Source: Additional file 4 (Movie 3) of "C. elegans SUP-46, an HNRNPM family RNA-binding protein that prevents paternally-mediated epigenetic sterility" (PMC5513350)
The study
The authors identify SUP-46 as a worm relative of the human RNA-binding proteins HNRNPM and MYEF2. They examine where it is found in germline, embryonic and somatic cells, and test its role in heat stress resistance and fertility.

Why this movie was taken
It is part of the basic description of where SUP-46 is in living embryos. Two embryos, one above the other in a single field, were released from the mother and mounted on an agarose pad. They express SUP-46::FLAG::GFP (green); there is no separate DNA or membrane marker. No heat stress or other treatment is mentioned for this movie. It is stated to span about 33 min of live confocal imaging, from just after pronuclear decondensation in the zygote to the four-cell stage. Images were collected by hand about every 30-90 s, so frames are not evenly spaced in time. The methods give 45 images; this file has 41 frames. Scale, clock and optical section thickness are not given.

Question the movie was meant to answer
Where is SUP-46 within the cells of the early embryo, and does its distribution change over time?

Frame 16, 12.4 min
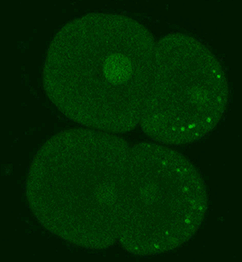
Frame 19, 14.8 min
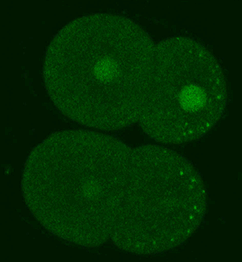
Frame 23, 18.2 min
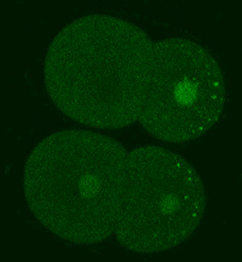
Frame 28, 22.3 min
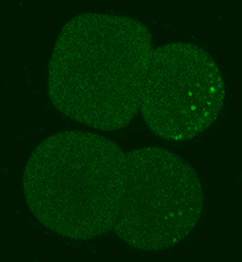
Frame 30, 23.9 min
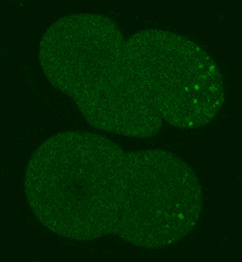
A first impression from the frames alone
SUP-46 granules gather on the P1 nuclear surface just before and during loss of the nuclear pool. Seen: small specks appear beside the still-bright P1 nucleus at 17.3 min, and one looks like a spike on it at 18.2 min. Several ring the fading nucleus at 19.8 min, and bright specks remain in that area at 20.6-21.4 min. Most earlier P1 specks were near the posterior cortex, so these appeared largely on the opposite, interior side. Established: stable P-granule association with nuclei is usually described in later P cells. Inference: this could be early or transient perinuclear docking, or SUP-46-containing RNP condensing at the envelope as the nucleus lets go of its pool. Chance overlap and a focal change are the plain alternatives.

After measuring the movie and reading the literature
Germ granules sit beside a dividing cell's nucleus
In one of two worm embryos, two or three small SUP-46 dots appear close to one side of the germline cell's nucleus just before it empties for division; they are probably ordinary germ granules that moved inward, and the second embryo does not repeat it.

The tests that would settle this cannot be run here: there is no z-stack, envelope marker, PGL-1 marker or photoconversion. The one replicate available goes against the claim. The lower P1 has no speck in the shell around its nucleus in 3 of 3 frames, although that nucleus is dim and probably off-plane. What follows rests on 1 of 2 cells.

P1 inherits the germ (P) granules. Most SUP-46 granules line its posterior cortex, while a separate SUP-46 pool fills the nucleus. In the upper embryo, specks appear beside the P1 nucleus from f21 and stay until f25. They are real: Z 9-11 for the brightest in each frame, against at most 5.3 around AB nuclei and 5.8 at the lower P1. The place they occupy is empty in f14-19. They lie on the upper and posterior-upper face, with one upper-anterior speck in f25, so neither 'anterior' nor 'ring' holds.

The excess is modest. With AP position kept, I count 2-3 specks where 0.5-1.0 are expected in f22-25. It stands out in f22-24, less in f25 (13% of placements match it), and not at all in f20-21. The frames show the same few granules, so this is one event. Detector settings shift the count by one.

Release from the nucleus is disfavoured but not excluded. Specks are already present when nuclear contrast is highest, f21-22, and upper AB loses its pool without making any. Granules across P1 later brighten, cortical ones included, which fits general growth as well as recruitment of released protein.

Docking is untested. The centres lie roughly 0.4-1.7 um outside the nuclear edge (scale inferred). The outlines of P1 and its nucleus shrink over these frames, so focal drift is a serious alternative. What does occur in both P1 cells is granules in the interior after nuclear loss.

The paper reports presumptive P granules in P1 and P2 and shows PGL-1 overlap in P2. Figs 3-5 and Additional files 5, 7 and 9 do not show or plot the prophase arrangement. The nearest paper I opened places pore association from P3, and another finds pore clusters missing until P4. Hird et al. 1996 could not be opened, so I make no claim of absence from print.

Most likely these are ordinary P granules that moved inward beside a prophase nucleus, or came into the plane there. It is a small lead, worth checking in stacks of many P1 cells.

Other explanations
(1) Focal change or chance overlap, about 32%. For: P1 outline area falls 6141 px (f18) to 5585 (f25) and nuclear radius 12.7 to 10.6 px, as a drifting plane or a shape change would give; hand-taken single planes; no repeat in lower P1 and a modest excess. Against: specks stay on one face for 4-5 frames while the nucleus is bright, with none in the next shell out. 
(2) Condensation of released nuclear SUP-46 at the envelope, about 8%. For: timing; the brightest granule in P1 rises from 1059 (f22) to 2272 (f29). Against: specks are present in f21-22 with nuclear contrast at its maximum (67, 64); brightening includes cortical granules; upper AB loses its pool with 0 specks. The 2D nuclear loss far exceeds granule flux, so mass balance cannot exclude it. The needed test, photoconversion, cannot be run. 
(3) Centrosome/dynein clustering, about 4%. For: one-sided position on the darker side of the nucleus (45-48 vs 50-55). Against: no tubulin marker; the darkness fades by f25. 
(4) Image noise or edge artefact, under 1%.

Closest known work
Nearest opened: PMC7900827, P granules in P1 at the two-cell stage, 'begin associating with nuclear pores' in P3. Same: P-lineage granules near nuclei. Differs: later cell, other markers, no prophase timing. What is left as new is only a possible, brief, one-sided proximity in P1, in 1 of 2 cells. 
PMC12050070 (opened): P granules overlay pore clusters, which are absent from the earliest embryonic precursors and return in P4; this weakens pore docking in P1. 
PMC4296509 (opened): P granules detach from nuclei at the oocyte-to-embryo transition and are dynamic in mitosis; no P1 perinuclear gathering in the passages read. 
PMC9686995 (opened): MEG-1 and PGL-3 granules in P1, perinuclear in P4. 
PMC10308366 (opened): nucleoporin foci vanish in mitosis, unlike SUP-46 granules here. 
PMC9772925 (opened): DLC-1 and P granule integrity; not P1 nuclei. 
PMC8238508 (opened): MEG-3/PGL-3 in two-cell embryos, nothing relevant in the passages read. 
Hird et al. 1996, the likely closest live study, is cited in PMC12050070 but could not be opened.

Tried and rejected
Raw peak detection without nuclear subtraction gave many false edge peaks and was replaced. The random-disc null in a check kept few placements and ignored the granules' posterior bias; it is replaced by the AP-matched null of a check, which lowers the excess. Raw counts near the pronuclei picked up texture inside them, so pronuclei are not a control. The automatic nucleus finder returned false objects in f13-17, including a cortical peak of Z 16.1 in f13; those are ignored. Linking specks from f25 to f27 was not possible at this interval. Not runnable here: z-stack, envelope, tubulin or PGL-1 marker, photoconversion.

